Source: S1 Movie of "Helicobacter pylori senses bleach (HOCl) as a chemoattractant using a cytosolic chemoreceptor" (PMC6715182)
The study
The authors test how the stomach bacterium Helicobacter pylori responds to hypochlorous acid (HOCl, bleach), and whether the cytosolic chemoreceptor TlpD is involved, using purified signalling proteins and films of swimming cells.

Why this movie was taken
It is the buffer control for a set of swimming films in which wild-type or mutant bacteria are mixed with a test solution. Here wild-type strain G27, grown in liquid culture until motile, was mixed 1:1 with PBS buffer (pH 7), placed under a coverslip and imaged immediately. Single panel, greyscale, brightfield, 20× objective, 37 °C; no fluorescent marker. The methods state 30 s recordings at 25 frames per second; no clock is printed, and the file has 617 frames. Scale bar 100 µm (printed as "100 uM"). The paper does not identify the large bright objects in the field.

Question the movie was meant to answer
How do wild-type bacteria swim in buffer alone, and how often do they change direction?

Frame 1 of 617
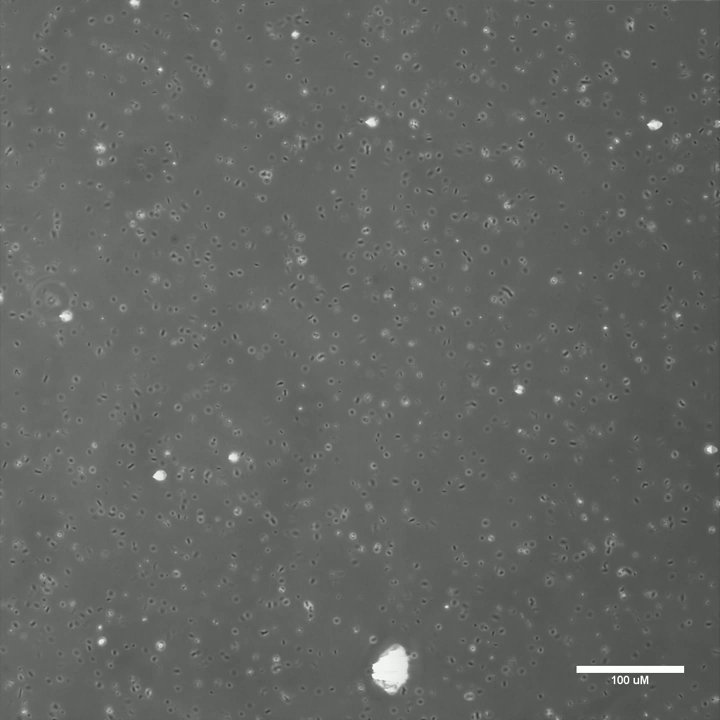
Each short dark rod or ringed spot is probably a single *H. pylori* cell, seen by its own refractile contrast. Hundreds of them are suspended in a thin layer of medium and PBS. Known from other work: a tuft of sheathed flagella at one pole, powered by the proton motive force, pushes the helical cell forward, and when the motors switch rotation the cell backs up or reorients. Chemoreceptors, including cytosolic TlpD, control the kinase CheA. Its phosphate passes to CheY, and CheY-P at the motor promotes reversals, so lower CheA activity means longer, straighter runs. With no HOCl added, this film should show the wild-type reversal rate set by basal signalling, against which HOCl responses can be judged.

At this moment the cells are well dispersed, with no obvious gathering around one site. Rods point in many directions, as expected without an imposed gradient, while ringed, blurred cells are probably tilted or lying at other depths. A few close pairs could be dividing cells or chance neighbours. The large bright bodies far exceed a bacterium, up to about 45 µm, and may be aggregates or debris; their identity is unknown. A single frame cannot show which cells are swimming or how often they turn.

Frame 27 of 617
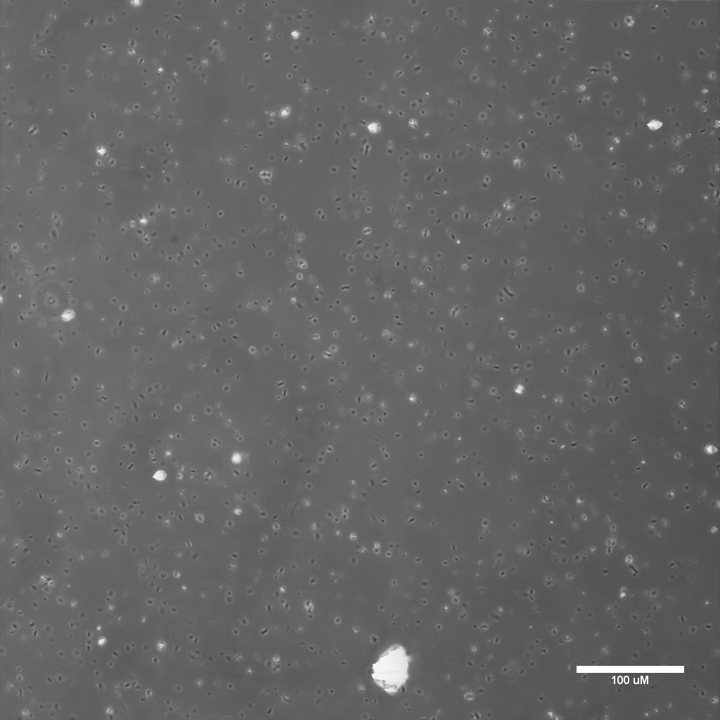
The wild-type cells are a mixed population: some swim and reverse within these few frames, while many others barely move. One rod slides about 12 µm along its own long axis, stops near frame 11 without turning its body, and backs up a similar distance along the same line. Brownian motion cannot drive such a directed run, and bulk flow would carry loose neighbours along too, so a switch in flagellar rotation is the likeliest cause. Reversing *H. pylori* are known mostly to retrace their paths [PMC7834020]. Reversing in buffer alone fits basal CheA supplying enough CheY-P to switch motors, although phosphorylation is not seen here. The stationary cells may be stuck to the glass or have idle motors.

Several bright bodies shift by a few micrometres in differing directions while others, including the largest, stay fixed. The loose ones are perhaps nudged by bacteria or local fluid motion. The cells show no evident gathering or dispersal.

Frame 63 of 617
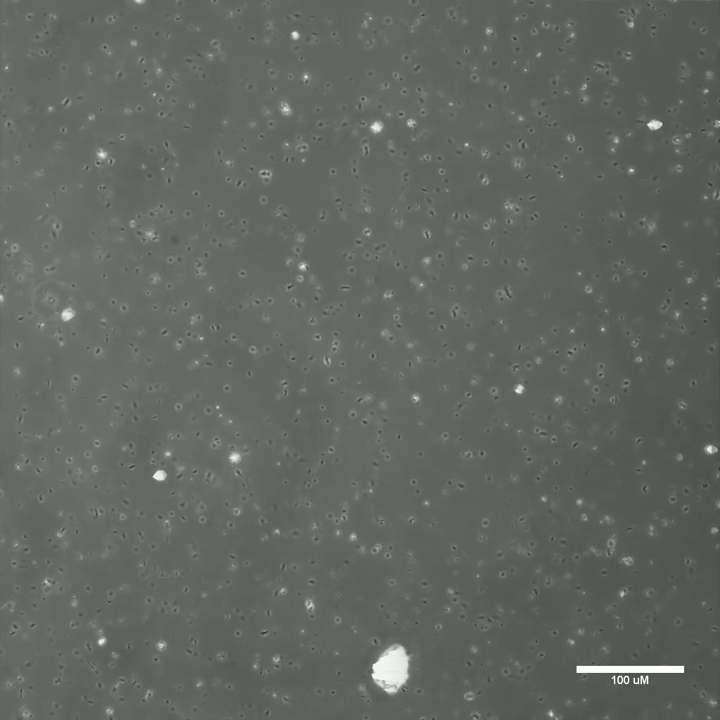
The wild-type population keeps the same split between swimmers and settled cells, with no sign of gathering or dispersal. A rod aligned with its path slides about 10 µm, stops near frame 51 and then backs up about 7 µm without swinging its body round, as expected when the flagellar motors switch direction. A tight cluster and several rods nearby keep both place and orientation. Persistent orientation makes surface attachment more likely than idle motors for those rods, since a free cell this small should rotate by Brownian motion.

A loose bright clump with small cells around it barely moves at first, then drifts about 10–13 µm over the second half of the interval, while a ringed cell beside it stays nearly still. Its outline and brightness also change, as if it were turning or tilting. Flagellated bacteria pushing on or attached to it could do this, though local flow or detachment from the glass cannot be excluded. The largest body stays fixed, arguing against stage drift.

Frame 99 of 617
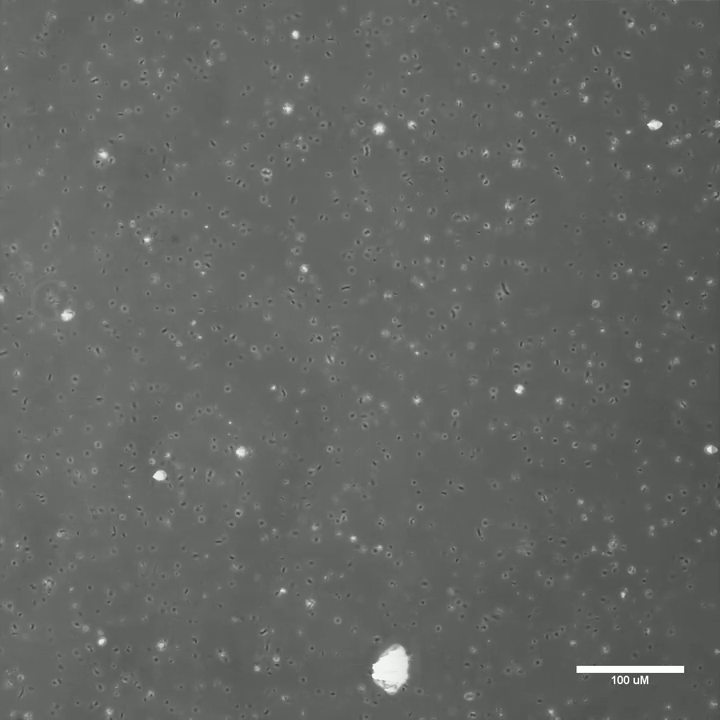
The wild-type cells in buffer keep running, reversing and settling in an even spread, so nothing suggests a collective response to the PBS. One small rod runs about 13 µm between frames 71 and 77, then returns about 5 µm along the same line by frame 85. This retracing fits a flagellar reversal rather than a wandering turn. A horizontal rod elsewhere holds its place and changes angle by only about 10°, which fits attachment to the glass better than an idle free cell. A close pair or long cell nearby stays within a few micrometres but changes from two separate spots to a slanted rod, probably turning or tilting in place, either tethered or with little net swimming.

A loose bright clump creeps about 8–9 µm, gradually and along a bent path, while its outline turns lobed; a compact body about 70 µm away stays fixed. This suggests a local push, perhaps from bacteria attached to or bumping it, although weak flow moving only unattached material remains possible.

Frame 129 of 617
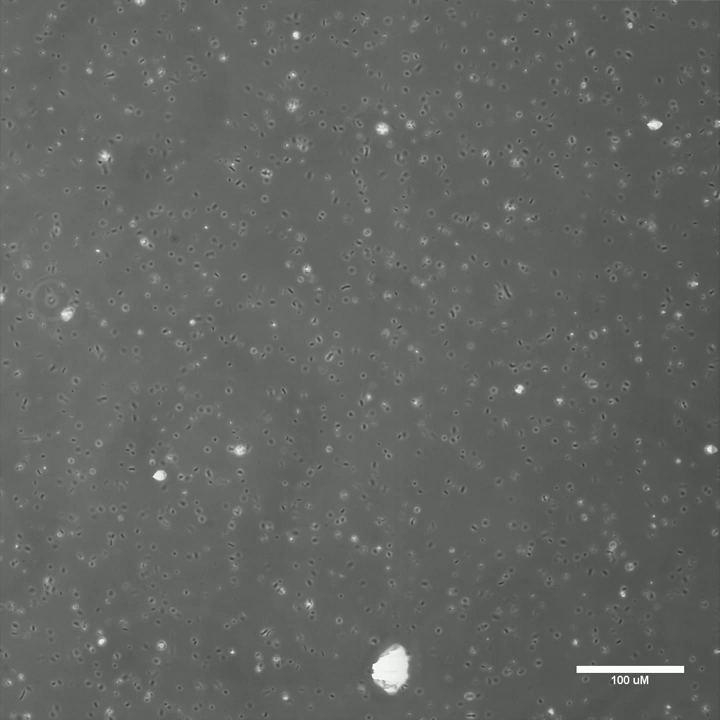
The wild-type cells keep swimming and reversing in buffer without gathering or dispersing. One rod runs roughly 15 µm from frame 109 to 121, then backs up about 4 µm, so the return leg is much shorter than the run before it. Unequal legs are expected if motor switching is random in time. The same horizontal rod, and a longer slanted body roughly 12 µm long, nearly hold place and angle, strengthening the case for attachment to the glass. At that length the slanted body is probably cells end to end or an elongated cell, since *H. pylori* is usually only a few micrometres long.

One loose clump stays still for about half the interval, then shifts roughly 5 µm and becomes dimmer and more diffuse, as if rolling or leaving focus. A neighbouring clump creeps about 3 µm the same way, but others elsewhere shift slightly in the opposite direction and compact bodies stay fixed. Uniform flow is therefore unlikely; local eddies or pushing by bacteria remain possible.

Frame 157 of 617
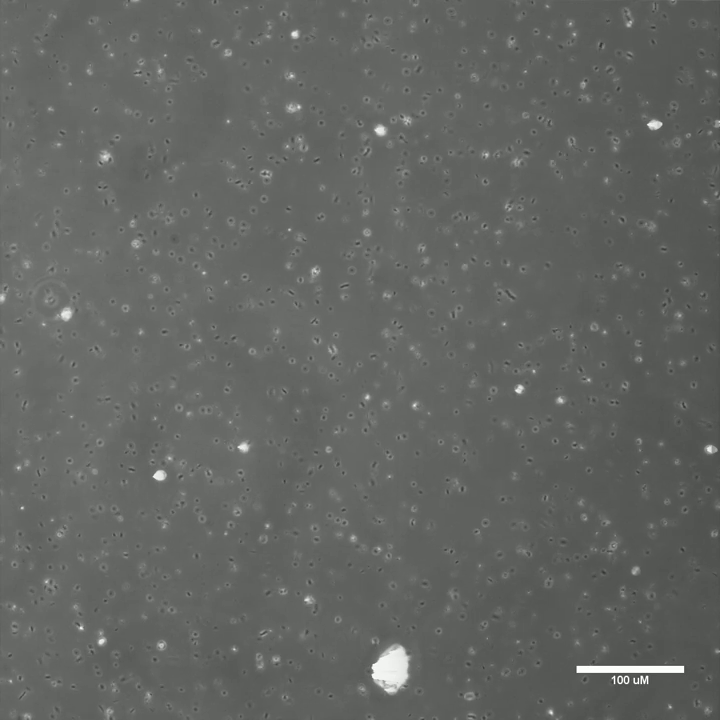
The wild-type cells keep swimming through a settled background, with no collective reaction to PBS. One cell runs about 20 µm, turns sharply near frame 147–149 and heads back about 6 µm along nearly the same line. The horizontal rod followed earlier still holds position and angle, as expected if it is stuck to the glass.

The loose clumps now argue more strongly against one shared current. Two of them, about 150 µm apart, creep in opposite directions, roughly 7 µm each. A third hardly moves at first, then shifts about 4–5 µm along a bent path as its outline goes from diffuse to lobed to pointed, as if turning. A compact body about 75 µm from it stays fixed. Attached or colliding bacteria probably push the clumps, though local eddies, including those stirred by swimmers, remain possible.

A long slanted body or pair of rods has apparently turned to a shallower angle and shifted several micrometres. If it is the 12 µm body noted earlier, that one is not firmly attached.

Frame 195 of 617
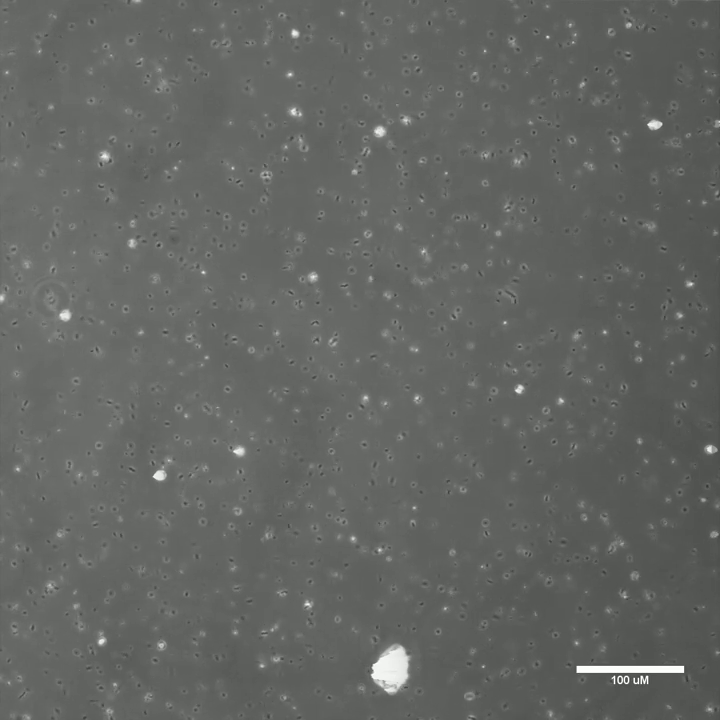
The wild-type cells keep swimming in buffer and the population stays evenly spread. One cell swims about 8 µm, reverses near frame 183 and returns a similar distance along almost the same line, a short out-and-back leg of the kind motor switching produces. The horizontal rod and a tight four-spot cluster hold position, as attached cells would.

One loose clump makes a distinct step: it stays put with a dark centre, then shifts about 5–6 µm partway through the interval and at once becomes compact and bright, with little movement afterwards. Start-stop motion coupled to an apparent turn or change of depth fits an intermittent push, probably by bacteria bumping or attached to it. Another clump creeps about 5 µm, mostly late, in a different direction, while a compact body nearby stays fixed. Local eddies are still possible.

A close pair or long cell reverses its slant and shifts about 6 µm late on, so it is mobile or loosely tethered. This turning is not evidence of a flagellar reversal, because no run is seen before or after it.

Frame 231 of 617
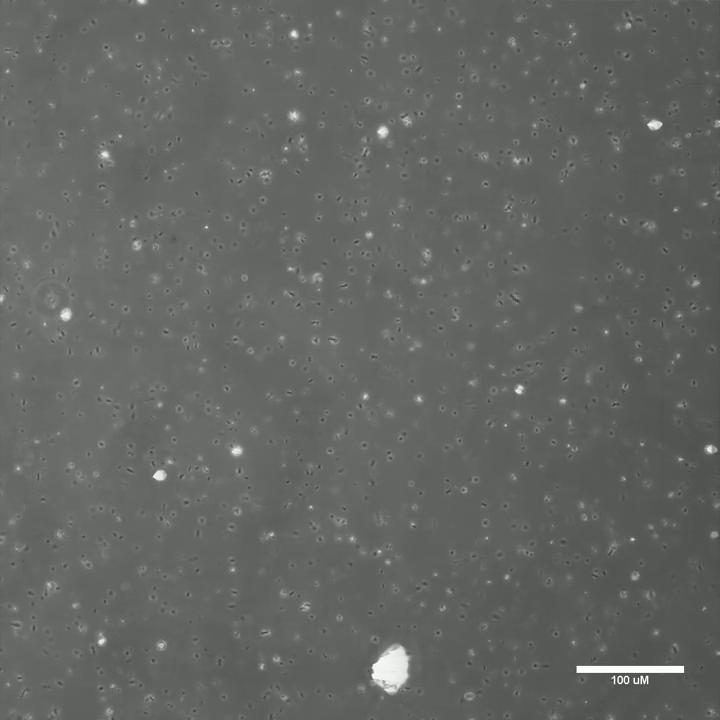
The wild-type cells keep swimming in buffer through an evenly spread, partly settled population, with no sign of a collective response to PBS. One rod swims about 15 µm along its own axis, reverses near frame 209 and retraces about 10 µm, keeping its body nearly parallel to the path. A small bright body, perhaps an out-of-focus cell or tiny clump, travels about 25 µm in mostly one direction before stalling, while nearby rods hold position. Such selective progress fits flagellar propulsion, either its own or that of attached bacteria.

A loose clump creeps about 4–5 µm and alternates repeatedly between compact and bright and diffuse and ringed. This suggests rocking or rotation, probably driven by attached or colliding bacteria, more than one isolated shove. Other clumps creep 3–5 µm in differing directions while compact bodies stay fixed, again arguing against uniform flow.

The familiar horizontal rod remains in place. A long slanted body nearby sometimes looks like two rods, favouring end-to-end or neighbouring cells over one elongated cell.

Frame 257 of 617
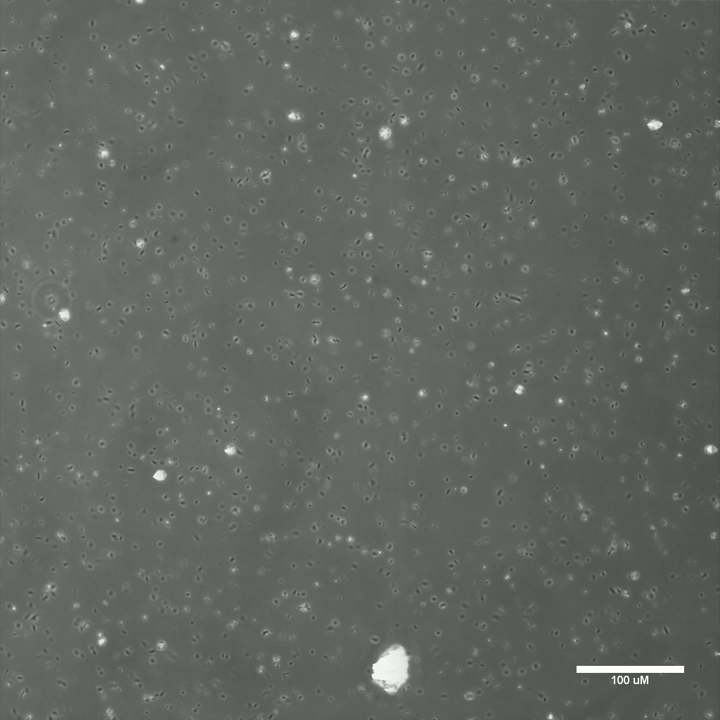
The wild-type cells keep swimming in buffer among settled neighbours, and they remain evenly spread, so PBS still provokes no collective response. One cell moves about 8 µm, turns back near frame 237 and then runs about 17 µm the opposite way, passing its earlier track. The horizontal rod keeps its place but late in the interval pivots by about 25° to a slant. It is therefore probably held at one point rather than glued along its length.

The loose clumps give a sharper test of flow against local pushing. One creeps about 5–6 µm, fairly steadily rather than in a step, with its outline changing from rounded to pointed as if it were slowly turning. The compact body about 75 µm away stays fixed. Elsewhere two clumps only about 25 µm apart shift roughly 3 µm in nearly opposite directions. Even a gentle local current should carry such close neighbours together, so attached or colliding bacteria are the likelier cause, though rotation could account for part of these small shifts.

A small bright spot appears near the creeping clump midway and then holds position, perhaps a cell that settled or tilted there.

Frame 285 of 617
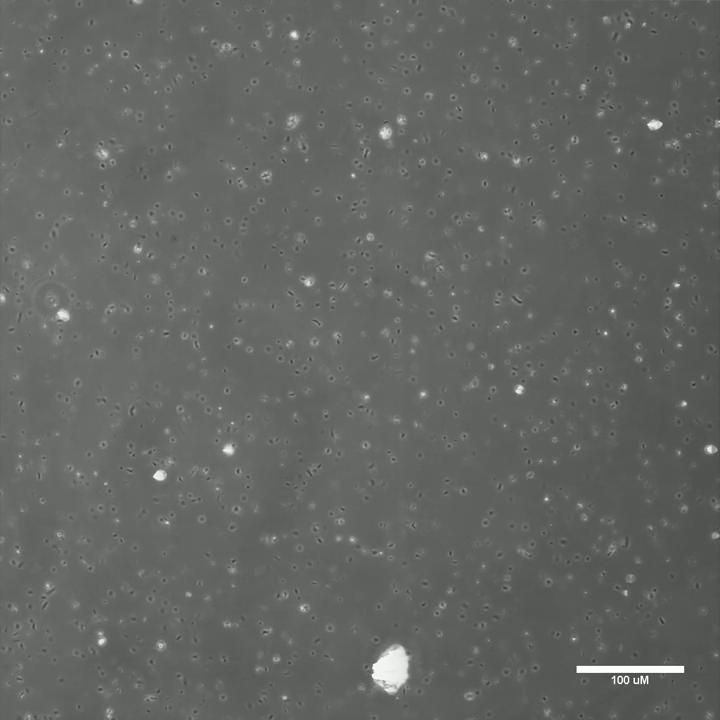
The wild-type cells go on swimming and turning back in buffer around settled neighbours, still evenly spread and with no collective reaction to PBS. One swimmer ends a run near frame 269 and heads back about 9 µm on a nearly parallel path. A shorter rod beside the long slanted body is no longer distinct by the end, while the long body stays within a few micrometres and tilts more steeply. This fits separate neighbours, one swimming off or leaving focus, with the longer body held or loosely tethered.

One loose clump keeps compact and bright at first, then turns diffuse and ringed about midway and stays so, ending roughly 5 µm away. That sequence suggests a single roll or change of depth rather than the repeated rocking seen in another clump. Others creep 5–6 µm, one sideways and brightening, another in a different direction and dimming, while compact bodies stay fixed. Bacterial pushing remains likely, but local eddies are possible and rotation may inflate these small shifts.

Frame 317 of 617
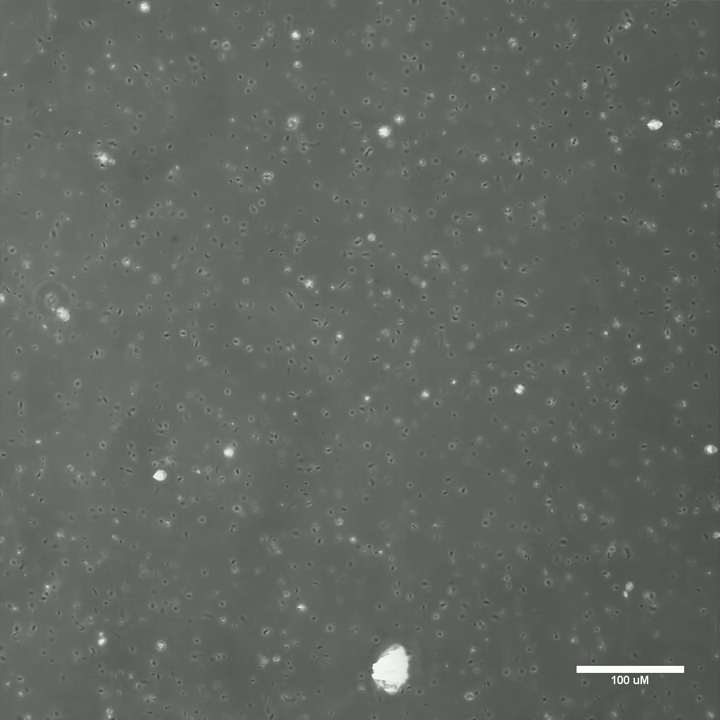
The wild-type cells keep swimming in buffer around settled neighbours and remain evenly spread, still with no collective reaction to PBS. One cell swims about 9 µm, turns back near frame 305–309 and returns about 6 µm beside its outward path. One loose clump makes a large move, about 16 µm: it barely shifts in the first third of the interval, then advances steadily in one general direction while dimming. A ringed cell about 30 µm away and the tight four-spot cluster stay put. This sustained drift suggests attached swimmers towing the clump. However, two other loose clumps move about 6–8 µm in broadly similar directions, so weak flow carrying only unattached material is harder to dismiss here than before.

Another clump alternates between compact and diffuse with almost no net travel, so it probably rocks on a point of attachment. The long slanted body swings back to a shallower angle within about 5 µm, which favours loose tethering over swimming.

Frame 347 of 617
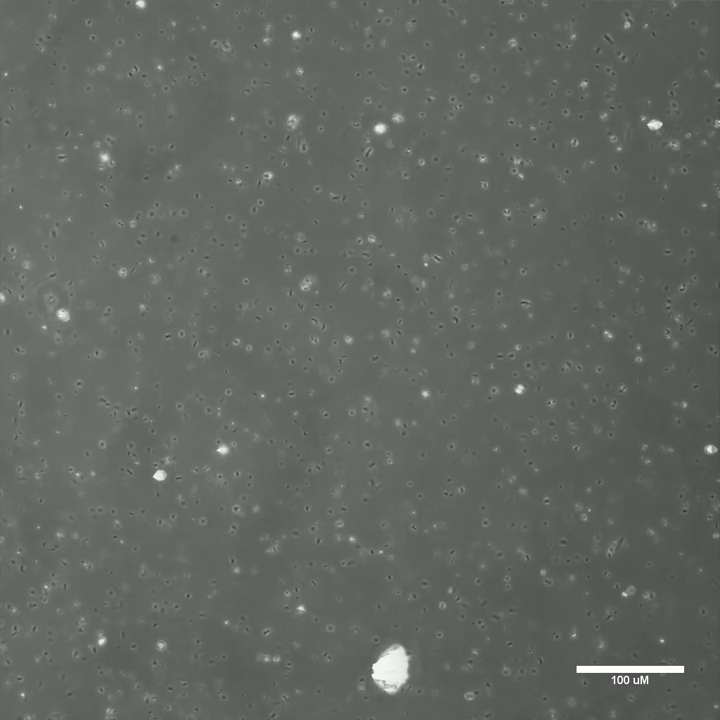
The wild-type cells keep swimming in buffer around settled neighbours, evenly spread and without a visible collective response. One faint swimmer covers about 7 µm, reverses near frame 335–339 and retraces the same distance by the end of the interval. The loose clumps now show that no single current carries them all. One barely shifts, jumps about 7 µm partway through the interval, then slows and stops after roughly 10 µm in all. Such a start-stop move fits a brief push from bumping or attached bacteria.

A small bright spot instead advances about 8 µm in a different direction and becomes dimmer and ringed, suggesting it also tilts or changes depth. Three other clumps share a third general direction, each moving about 4–6 µm, while a compact body about 60 µm from one of them stays fixed. Uniform flow, which seemed harder to dismiss last time, now looks less likely, but local eddies remain possible.

Another clump goes from compact to broad and diffuse with little net travel, probably rolling or changing depth.

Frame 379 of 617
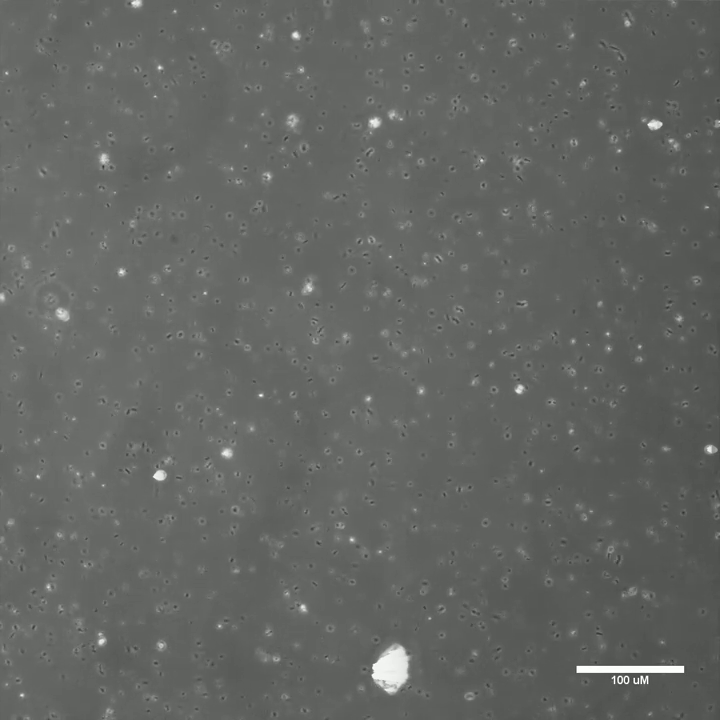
The wild-type cells keep swimming in buffer among settled neighbours, evenly spread and with no collective response to PBS. One dark rod runs about 20 µm, stops near frame 367 and comes back about 7 µm along its path, a clear single-cell reversal. The clumps give mixed evidence about what moves them. Two loose ones about 20 µm apart creep in the same direction, roughly 5–7 µm, while a slanted rod just beside them holds place and angle. Shared motion suggests a local eddy carrying unattached material, or a link between the clumps with bacteria pulling both. A third clump, over 300 µm away, creeps about 5 µm the opposite way and becomes rounder, while a compact body near it stays fixed, so one uniform current still does not explain everything.

Another clump turns from diffuse to bright and compact early in the interval with only about 3 µm of net travel, probably rolling or changing depth. Several small bright spots appear and some persist, perhaps cells tilting or changing depth.

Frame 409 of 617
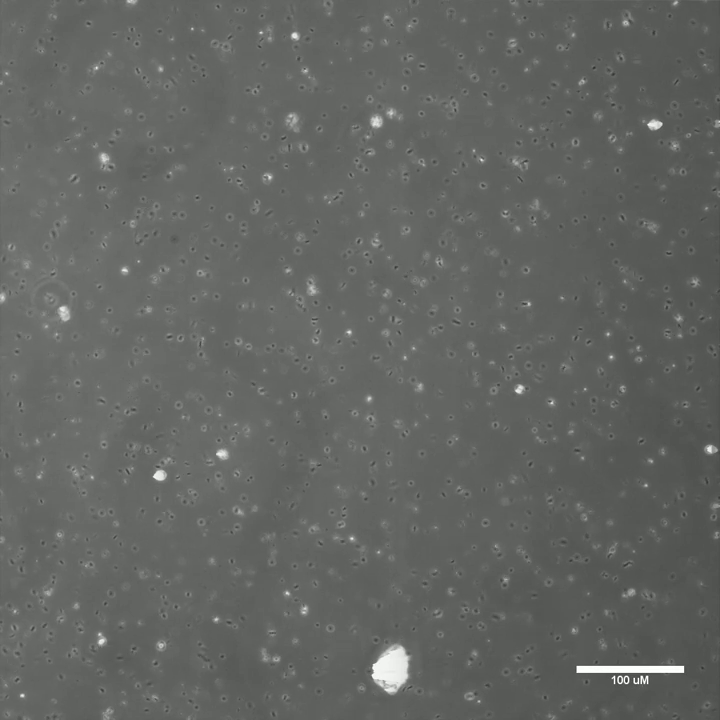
The wild-type cells keep swimming in buffer among settled neighbours, evenly spread and with no collective response to PBS. One slanted rod backs up about 9 µm along its own axis from about frame 395 and then starts forward again near frame 405. This shuttling shows repeated motor switching in a single cell. A nearly horizontal rod in the upper half instead edges about 4 µm sideways while keeping its angle, then brightens at one end, perhaps by tilting. A slow sideways slide fits loose attachment, weak flow or feeble propulsion better than a free swimming run, whereas another slanted rod stays fixed.

Four loose clumps creep about 2–3 µm in that same general direction, so weak flow carrying unattached material is plausible here. Another clump, however, barely shifts at first, then moves about 4–5 µm nearly the opposite way, mostly at the end, with a compact body about 60 µm away fixed. Local eddies or bacterial pushing therefore still explain more than one uniform current. One of the four goes from compact to broad and mottled, probably by rolling or changing depth.

